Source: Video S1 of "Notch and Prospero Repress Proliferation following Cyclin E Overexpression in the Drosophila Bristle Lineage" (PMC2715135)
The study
The authors overexpress the cell cycle regulator Cyclin E in the cells that form the fly's external mechanosensory bristles, and follow cell divisions and cell identities in living and fixed pupae.

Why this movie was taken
It is the control, without Cyclin E overexpression, for comparison with the overexpression movies. It shows a living pupa, neur>H2B::YFP, PON::GFP: the neuralized-GAL4 driver expresses both markers in bristle lineage cells. H2B::YFP labels DNA (nuclei, chromosomes); PON::GFP (Partner of Numb) is used to tell daughter cells apart at each mitosis. The caption gives H2B::YFP as green and PON::GFP as red, but in the frames the nuclei look red-orange and the surrounding cell green, so the colours may be swapped. Single panel, confocal, dorsal view, anterior up. About 130 frames; the methods give one image every 3 min at 25°C for the overexpression movies, probably the same here. No clock or scale bar is visible in the supplied frames.

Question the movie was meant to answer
In a control pupa, when and how do bristle lineage cells divide, and how is PON distributed between the daughters?

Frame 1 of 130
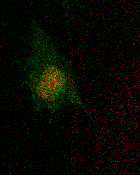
The bristle lineage begins with one sensory organ precursor (pI), singled out from the epidermis by Notch-mediated lateral inhibition. In other studies, pI divides along the body axis into an anterior pIIb and a posterior pIIa. Before that division, the Par complex drives Numb and its adaptor PON to the anterior cortex, so pIIb inherits them; Numb blocks Notch there, while pIIa responds to Notch. pIIb then produces a glial cell and pIIIb, pIIa makes the shaft and socket cells, and pIIIb makes the neuron and sheath cell. This control sets the normal order of those divisions and the normal sharing of PON, against which excess Cyclin E can be judged.

Here a single cell expresses the neuralized-driven markers among unlabelled epidermal neighbours, so it is most likely pI before its division. It is in interphase: H2B::YFP fills one large, rounded nucleus with no condensed chromosomes, and PON::GFP is spread through the cytoplasm without a clear cortical crescent, as expected before mitotic polarity is set up. The cell body tapers anteriorly and sends a thin extension posterolaterally, so it has not rounded up. It is probably in G2, where pI is known to pause, but H2B cannot show this. The dim signal may reflect recent driver activation.

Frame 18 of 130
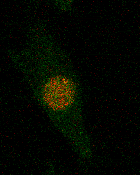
The presumed pI stays in interphase through about 50 minutes, if frames are 3 min apart, while reshaping its body. H2B::YFP still fills a round nucleus without condensed chromosomes, and PON::GFP remains diffuse, with no anterior crescent. This fits a cell that has not yet switched on mitotic Cdk1 and, with it, the aPKC-dependent cortical sorting of Numb and PON; the G2 pause remains an inference.

The cell is not static, however. Its thin posterolateral extension disappears, the posterior side broadens, and then it draws out into a long, thick process, while the anterior end stays extended and gains a lateral arm. The cell is therefore now stretched roughly along the anterior-posterior axis, the opposite of mitotic rounding. In other studies, bristle precursors extend actin-rich protrusions that carry Delta to inhibit more distant cells; these may be related, though a focal shift could contribute. Faint labelled patches at the field edges probably belong to neighbouring precursors.

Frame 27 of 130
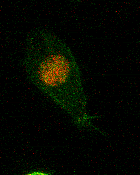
The presumptive pI now withdraws its extensions and gathers into a shorter, broader teardrop, probably early rounding on the way to mitosis. For most of this stretch the nucleus moves anteriorly inside the stretched cell while the posterior process stays long. Only in the last 3 minutes or so, at the assumed interval, does the process shorten sharply toward the nucleus, losing about a quarter of its length; the anterior lateral arm has been absorbed by then. Rounding in other cells comes from loosened adhesion and rising cortical actomyosin tension, probably at work here too. Thin strands splay from the tip of the process. They were already there while it was at its longest, so they look more like protrusions reaching among the epidermal neighbours that become anchors during withdrawal than retraction fibres made by it.

PON::GFP begins to outline the cell's lateral and posterior edges faintly, suggesting cortical recruitment, but no anterior crescent has formed. H2B::YFP still fills a round nucleus, now closer to the anterior end, without clear chromosome condensation, so mitosis is not yet evident.

At the posterior field edge, a labelled neighbour abruptly shows a bright, curved anterior edge. It may be a precursor already in mitosis with PON at its anterior cortex, but too little of it is visible to confirm this.

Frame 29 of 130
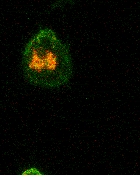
The presumed pI enters mitosis and polarises, over about 6 minutes if frames are 3 min apart. Rounding finishes first: the long posterior process is gone within one frame, while H2B::YFP still fills a round nucleus. By the next frame the chromatin has condensed into a compact, two-lobed mass lying across the anterior-posterior axis, which fits prometaphase after nuclear envelope breakdown, with Cdk1 now active. If this mass becomes the metaphase plate, the spindle will lie roughly anterior-posterior.

PON::GFP changes sides as the chromosomes condense. It first marks the posterior and lateral cortex, partly perhaps because membrane from the retracted process gathers there, then weakens posteriorly and strengthens along the anterior cortex. In other studies, aPKC phosphorylation excludes Numb from the posterior cortex; the same sorting is probably acting here, although a focal shift could exaggerate it. The crescent is still incomplete.

The posterior neighbour keeps its strong anterior PON edge, with H2B briefly visible beneath it, supporting a mitotic precursor.

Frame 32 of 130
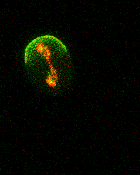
The precursor completes its polarity and splits its chromosomes along the axis of that polarity, all within about 9 minutes if frames are 3 min apart. PON::GFP sharpens into a continuous anterior crescent and nearly vanishes from the posterior cortex, so the incomplete sorting seen earlier was real and finishes by metaphase.

The chromosome plate first tilts, then returns to lie across the anterior-posterior axis beneath the crescent, suggesting that the unlabelled spindle rocks into line. In other studies, anterior Pins and posterior Frizzled/Dishevelled recruit Mud and dynein to pull on astral microtubules.

By the next frame the sister chromatids have moved apart in anaphase, so APC/C has probably triggered cohesin cleavage. One set lies under the PON crescent, the other in PON-poor cytoplasm. The thin H2B strand between them is probably trailing chromosome arms, though a transient bridge is possible. The cell elongates, but no furrow is visible yet. An anterior cell inheriting PON would be pIIb.

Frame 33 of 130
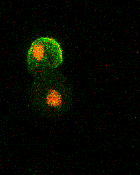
The precursor finishes separating its chromosomes and divides its cytoplasm unequally in fate determinants, within about 3 minutes if the interval is as assumed. The posterior chromatin moves much farther than the anterior set, and the faint cell body lengthens posteriorly, as expected of anaphase B spindle elongation. Each H2B::YFP mass is now compact and rounded, consistent with telophase. The strand between them has gone, supporting trailing chromosome arms rather than a lasting bridge.

A waist now lies between the two masses, and the PON-rich cortex curves inward there, most clearly on one side. This is probably the cleavage furrow, closed by a RhoA-driven actomyosin ring; whether abscission has occurred cannot be seen. The furrow falls near the edge of the crescent, so the anterior daughter keeps nearly all cortical PON::GFP, while the posterior one has only faint diffuse signal. These are therefore the presumptive pIIb and pIIa. Numb probably travels with PON to block Notch in pIIb, but neither is labelled here.

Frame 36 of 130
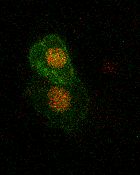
The two daughters leave mitosis as separate compartments, and the anterior one, presumptive pIIb, keeps most of the PON. Within one frame PON::GFP forms a closed ring around pIIb, brightest at the new boundary with presumptive pIIa. This supports furrow closure, though a narrow bridge could persist. Both H2B::YFP masses swell into dimmer, round nuclei over about 9 minutes, as expected when chromatin decondenses and nuclear envelopes re-form.

PON then loosens from the cortex: the outline fades, the boundary patch becomes diffuse and disperses, and the remaining signal is mostly cytoplasmic. Falling mitotic kinase activity probably ends the cortical anchoring, although focus may add to the dimming. pIIa stays PON-poor, so the inequality outlasts the crescent.

Both cells also relax from rounding. pIIb stretches toward pIIa, pIIa spreads, and their nuclei draw closer. In other studies, Notch signalling at this fresh interface begins to separate their fates; here it is unlabelled.

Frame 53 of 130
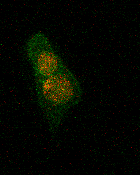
The two daughters settle into interphase, and the visible inequality in PON largely disappears. Over roughly 50 minutes at the assumed interval, PON::GFP around presumptive pIIb fades while presumptive pIIa stays labelled, so by about 20 to 30 minutes both have similar diffuse signal and no clear boundary. Inherited PON is probably turning over while neuralized-GAL4 drives fresh synthesis in both cells, although overlap of the cells could blur the difference. PON thus reports a mitotic inheritance, not lasting identity; the fates are presumably held by unlabelled Notch targets.

The nuclei also diverge. The pIIa nucleus swells clearly, mostly early, whereas pIIb's changes little, and its H2B::YFP looks dimmer, probably diluted. DNA replication cannot be read from H2B. One brighter H2B patch in the pIIa nucleus appears only at the end and is not evidence of condensation.

The nuclei come to lie almost touching, while pIIb draws out anteriorly and pIIa sends a tapered process posteriorly. Neither cell has rounded or formed a crescent, so no second division has begun.

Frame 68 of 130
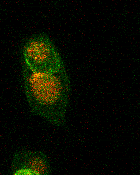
The anterior daughter, presumptive pIIb, now appears to prepare for mitosis before its sister, about 105 minutes after pI divided at the assumed interval. For most of this stretch both cells stay in interphase, with diffuse PON::GFP and nuclei that move apart and back together. Then, within the last 9 minutes or so, pIIb shortens and rounds, its nucleus sits far anteriorly, and PON gathers along its lateral and posterior cortex, against pIIa. This is new recruitment, since the inherited PON had already dispersed, and probably reflects rising mitotic kinase and aPKC activity.

H2B::YFP is somewhat clumpy in pIIb but not clearly condensed, so this is at most early prophase. In other studies pIIb divides before pIIa and places Numb and PON basally for the glial daughter; depth is not resolved here.

pIIa keeps its larger nucleus, diffuse PON and posterior taper. Shifting bright H2B patches at the nuclear edges are probably heterochromatin. A posterior neighbour again shows strong cortical PON, perhaps also a dividing pIIb.

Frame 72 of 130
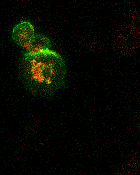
Presumptive pIIb divides first, and presumptive pIIa enters mitosis right behind it. pIIb rounds fully as its H2B::YFP condenses into distinct chromosome clumps, confirming the earlier suspicion of mitotic entry. PON::GFP rings its whole outline, as expected if this dorsal view cuts across a crescent facing along the apical-basal axis. Within about 3 minutes at the assumed interval, pIIb is replaced by a smaller PON-rimmed cell, and then a second labelled body appears between it and pIIa. Division is the likely explanation, but anaphase was not captured and focus shifts, so I cannot say which is the glial cell or pIIIb.

pIIa's chromatin then turns clumpy and condenses into irregular chromosomes as its posterior taper retracts, suggesting prophase to prometaphase. PON first marks one side, then forms a strong anterior crescent facing the pIIb progeny. In other studies, the anterior pIIa daughter inherits Numb and makes the shaft.

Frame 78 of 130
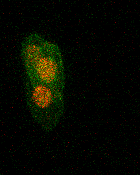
Presumptive pIIa divides asymmetrically, making an anterior daughter that inherits most of the PON::GFP, the presumptive shaft cell, and a PON-poor posterior one, the presumptive socket cell. Its chromosomes first gather into two clumps, then form an open ring beneath the anterior crescent, probably chromosomes arranged around a tilted spindle. By the next frame, about 3 minutes later, the chromatids have separated along the anterior-posterior axis, the anterior set lying within the PON-rimmed cortex.

PON then outlines the anterior daughter, including its new boundary with the posterior cell, supporting furrow closure. Over the last 6 to 9 minutes both nuclei round up and enlarge, and PON becomes diffuse, repeating the mitotic exit seen after pI. Numb probably travels with PON to block Notch anteriorly.

Two further H2B bodies beside pIIa's progeny strengthen the case that pIIb divided earlier. One then drops from view, more likely out of focus than lost; which is the glial cell or pIIIb remains unclear.

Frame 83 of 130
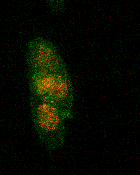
The four-cell cluster is now in interphase, and the nuclei rebuilt after pIIa's division keep growing. The presumptive socket nucleus enlarges and lengthens over about 15 minutes at the assumed interval, probably through chromatin decondensation and nuclear import. In other studies, shaft and socket cells later endoreplicate to support their large cuticular structures, but this growth is too early and too indirect to show that.

Beside it, what looked like one nucleus broadens steadily and resolves into two overlapping H2B::YFP bodies lying side by side, one with more PON-linked signal over it. Neither passed through condensation, so this is probably a cell returning to view or sliding past its sister, not a new division. This supports the earlier view that the missing pIIb daughter was out of focus, and brings the visible count to four.

PON::GFP stays diffuse without a crescent, so pIIIb has not visibly entered mitosis. The socket cell's posterior taper remains PON-poor, so the inherited difference still lingers.

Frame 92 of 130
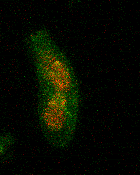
The four-cell cluster stays in interphase and rearranges: its nuclei change neighbours rather than divide, over about 27 minutes at the assumed interval. The smaller, PON-associated nucleus separates from the larger one beside it, probably the presumptive shaft nucleus, and appears to move posteriorly until it caps the presumptive socket nucleus. It is indistinct for one frame on the way, so its path is not certain. This supports two overlapping cells rather than a new division. Meanwhile the dim anterior nucleus comes to lie alongside the shaft nucleus, leaving a nucleus-free anterior process.

The mobile nucleus may be the glial cell: in other studies, it is small, inherits Numb, sinks basally and migrates before dying. Without a fate marker or depth, pIIIb remains possible, and no H2B fragmentation suggests death here.

PON::GFP remains diffuse, with no lasting crescent, and chromatin stays uncondensed, so pIIIb has not visibly entered mitosis. The socket cell's posterior end broadens and shows PON signal closer to the rest, so its inherited difference is probably fading through new synthesis, though overlap could contribute.

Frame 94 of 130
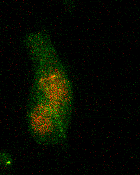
The four-cell cluster stays in interphase and its nuclei keep shifting, now packing toward the posterior half over about 6 minutes at the assumed interval. The anterior pair, probably the presumptive shaft nucleus with the dim nucleus beside it, moves posteriorly and overlaps more, lengthening the nucleus-free anterior process by about 40%. The small nucleus capping the presumptive socket nucleus slips to its side and blends toward the shaft nucleus, so it has not settled in a posterior position. Shuffling like this neither supports nor excludes a glial identity, since the cell is still inside the cluster. Cytoskeletal pulling on nuclei or cells sliding over one another could explain these moves; the markers cannot separate them.

PON::GFP remains diffuse with no crescent, and H2B::YFP shows no condensation, so pIIIb has not visibly divided. At the posterior edge, a neighbouring cluster concentrates PON first along a cortical line and then into a compact spot, finally overlapping H2B signal. This could be a small mitotic cell, PON gathered at a fresh division boundary as after pI's division, or a condensed fragment, but too little is visible to decide.

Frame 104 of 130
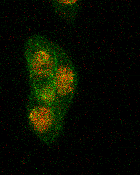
The anterior cell of the four-cell cluster is probably pIIIb, and it may now be starting to round for its division. Over about 30 minutes at the assumed interval, its dim nucleus separates from the presumptive shaft nucleus and moves into the formerly nucleus-free anterior process, stretching on the way and then becoming rounder. At the end the anterior tip broadens and faint PON::GFP outlines this cell, including its boundary with the presumptive shaft cell. pIIb similarly moved its nucleus anteriorly and gathered cortical PON before mitosis, but H2B::YFP here is only patchy, with no clear condensation or crescent.

The smallest nucleus, dim in H2B and overlaid by PON, moves beside the presumptive socket nucleus, then returns anteriorly between the others. Its small size and mobility favour the glial cell again, although its path is not a one-way migration. The presumptive shaft and socket nuclei remain large and interphase-like. All four nuclei are now distinct, supporting the earlier count.

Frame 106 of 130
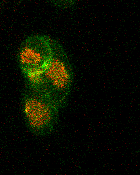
The anterior cell, presumptive pIIIb, now enters mitosis and polarises, about 100 minutes after pIIb divided at the assumed interval, confirming the suspected rounding. Its H2B::YFP first breaks into coarse clumps around a dimmer centre, probably prophase. By the next frame it forms a smaller, brighter mass against the cell's outer side, as expected of prometaphase or metaphase with Cdk1 active. The chromatids have not visibly separated.

As the cell rounds, PON::GFP gathers into a bright crescent on its posterior-medial cortex, facing the small nucleus and the presumptive shaft cell. The sorting is probably aPKC-driven again, but unlike in pI and pIIa, this crescent is not anterior. In other studies, pIIIb's Numb-inheriting daughter becomes the neuron and the other the sheath cell. Some of this PON may belong to the adjoining small, presumptive glial cell, whose nucleus moves up against the crescent. The shaft and socket nuclei remain in interphase, so mitotic entry is specific to pIIIb.

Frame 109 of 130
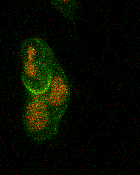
Presumptive pIIIb holds its polarity through about 6 minutes at the assumed interval, then probably starts anaphase in the last 3. Its condensed H2B::YFP first lies roughly across the anterior-posterior axis above the PON crescent, irregular but unseparated, as expected while chromosomes align and the spindle checkpoint restrains APC/C. It then draws out along that axis into two lobes joined by a thin strand, resembling pI's early anaphase, while the cell lengthens. A metaphase plate rotated edge-on remains possible, since the lobes are uneven and no furrow is visible.

PON::GFP sharpens into a thin, continuous posterior crescent that follows pIIIb's expanding outline, so most of it belongs to pIIIb rather than the small neighbour. If the chromatin is separating, the posterior daughter should inherit PON and, by its known association with Numb, become the presumptive neuron.

The small nucleus becomes indistinct between the crescent and the presumptive socket nucleus, probably pushed aside or overlapped. The presumptive shaft nucleus shifts posteriorly; both large nuclei remain in interphase.

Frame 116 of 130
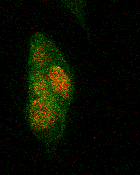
Presumptive pIIIb completes its division, ruling out the rotated metaphase plate considered earlier. Its H2B::YFP lobes become two separate, compact masses, and within about 3 minutes more at the assumed interval a bright PON::GFP patch appears between them. This resembles the new boundary after pI's division and probably marks the closing furrow, though abscission cannot be seen.

The posterior crescent breaks into lines along the sides of the posterior daughter, then PON disperses through the cytoplasm. That daughter most likely inherits the PON and is the presumptive neuron; the anterior one is the presumptive sheath cell. Equal-looking diffuse signal afterwards means their later PON levels cannot confirm this.

Both daughter nuclei round up and decondense as mitotic kinase activity presumably falls. The posterior nucleus settles beside the presumptive shaft nucleus, though the small presumptive glial nucleus may overlap it: only four nuclei are distinct, so the expected fifth is unresolved. Shaft and socket nuclei stay in interphase.

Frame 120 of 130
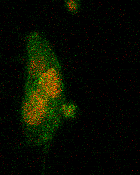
The five-cell cluster now appears to shed its smallest member, most likely the presumptive glial cell. Through the first 9 minutes or so at the assumed interval, the socket region broadens posterolaterally, as if a small body overlapped it. Within one further frame a compact, round body carrying both H2B::YFP and PON::GFP lies just outside the cluster, and the socket region narrows. The exit path was not seen. In other studies this cell leaves and then dies by apoptosis; its small, rounded form fits either migration or early death, but no fragmentation shows which. A similar body appears beside the anterior neighbouring cluster, hinting at a programmed step.

The presumptive neuron nucleus moves posteriorly onto the socket nucleus, so the remaining nuclei plus this body could account for all five cells. PON stays diffuse and chromatin uncondensed, so no further division begins. A faint posterior process lengthens; calling it an axon would be premature.

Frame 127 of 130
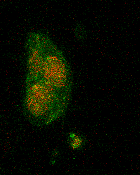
The presumptive glial cell now leaves the bristle cluster altogether and looks increasingly like a dying cell. It separates within about 3 minutes at the assumed interval, lingers near the cluster for about 10 minutes, then drifts farther posteriorly. Its H2B::YFP packs into a small mass and brightens by about half in the first 6 minutes, then dims to its starting level while staying just as small; loss of signal and loss of focus cannot be told apart. A PON::GFP-rich knob without obvious H2B stays on the side toward the cluster. The compaction suggests chromatin condensation and apoptotic blebbing; in other studies a condensed nucleus marks the dying glial cell of this lineage (PMC2574411). The knob could instead be a trailing process of a migrating cell, since in abdominal bristles this small cell also moves away posteriorly before any axon grows (PMC2409322), and an engulfing neighbour could be carrying the remains. A faint speckled body behind the cluster may be another fragment or remnant of the posterior process. The anterior neighbour's body shows off-centre H2B within a PON rim, then fades, through death or loss of focus.

The remaining cells pack into a smooth ovoid as the faint posterior process disappears, so it was not a lasting axon. Shaft, socket and dim anterior sheath nuclei stay in interphase; the presumptive neuron nucleus is probably hidden by overlap. No further division begins.

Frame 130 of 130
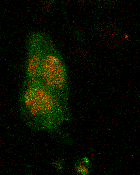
The cluster stays quiescent while the presumptive glial cell keeps travelling away, moving posteriorly over about 9 minutes at the assumed interval, fastest at first, until it reaches the field edge. Its PON::GFP-rich knob swings from one side of the H2B::YFP mass to the other and briefly stands apart on a thin link. A loosely attached apoptotic bleb fits this better than an anchored trailing process, but the H2B mass has not broken up, so death remains unproven. The faint fragment moves much less.

The cluster's posterior edge loosens from its smooth ovoid, while the large presumptive shaft and socket nuclei and the dim anterior sheath nucleus remain uncondensed. The presumptive neuron nucleus is still unresolved.

With PON diffuse and no mitosis for nearly an hour after pIIIb's division, the control lineage appears to have stopped dividing, after pI, pIIb, pIIa and pIIIb in turn. PON went to the anterior daughter of pI and pIIa and probably to the posterior daughter of pIIIb; pIIb's sharing was unresolved.

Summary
The bristle lineage turns one precursor into different cells by coupling each mitosis to a fresh cortical polarity. Times count from frame 1, assuming 3-minute intervals. Presumptive pI stayed in interphase and extended processes, which it retracted sharply at about 78-81 min. It then rounded, gathered PON::GFP into an anterior crescent and divided at about 93-96 min. Presumptive pIIb took most of the PON, about three times as much as pIIa around its nucleus, but the ratio fell to about 1.2 within 40 min as the nuclei re-formed and PON dispersed.

pIIb divided at about 205-215 min, followed by presumptive pIIa at about 220-225 min. Presumptive pIIIb entered mitosis at about 310-315 min and separated its chromatids at about 325-330 min. Interphase PON was diffuse each time, so polarity was rebuilt for each mitosis.

At about 355 min a small, PON-rich cell, probably glial, left the cluster. The others stayed in interphase until the end, at 387 min. In other studies, Numb segregates with PON and blocks Notch in the daughter that inherits it; neither was labelled here.

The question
The movie answers this partly. It clearly shows the order pI, pIIb, pIIa, pIIIb. PON went to the anterior daughter of pI (frames 29-36) and of pIIa (frames 72-78). In pIIIb a posterior crescent formed (frames 106-109), so the posterior daughter probably inherited it (frames 109-116).

pIIb's division (frames 68-72) is inferred: anaphase was not caught, PON ringed the cell, and depth was unresolved. Gaps were about 115 min between the pI and pIIb divisions and again between pIIb and pIIIb. The first gap fits published timing, about 17 to 19 h after pupariation in PMC2574411 and 1 h 50 min in abdominal bristles in PMC2409322, which supports the assumed interval. Fates are inferred from position and order, and this is mainly one cluster, so normal variation remains unknown.

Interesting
1. PON marked pI's posterior and lateral cortex before moving anteriorly (frames 27-29). General cortical recruitment may precede aPKC-driven exclusion, though membrane from the retracting process or a focal shift could contribute. Confidence: moderate to low. Test: fast 3D imaging of PON with a membrane marker and aPKC, with and without acute aPKC inhibition.

2. The nuclei of pI, pIIb and pIIIb all moved anteriorly before mitosis (frames 18-26, 63-68 and 95-104). In pI this began before the posterior process shortened. It could position the spindle, or simply reflect cell reshaping and crowding. Confidence: good for the movement, low for its purpose. Test: image microtubules and centrosomes, then disrupt dynein or the LINC complex in these cells and measure spindle position and PON sharing.

3. The presumptive glial cell left about 30 min after pIIIb's division, and the anterior neighbouring cluster showed a similar body (frames 116-130). In the same study's Cyclin E recording, several clusters also shed a small, compact body posteriorly, so exit looks like a regular step; it may be scheduled, or pushed by packing. Compact H2B and a PON-rich knob suggest early apoptosis, unproven here because H2B later dimmed without clearly breaking up. Confidence: good for exit, low to moderate for identity and death. Test: image Repo and caspase reporters, block caspases with p35, and delay pIIIb's division.

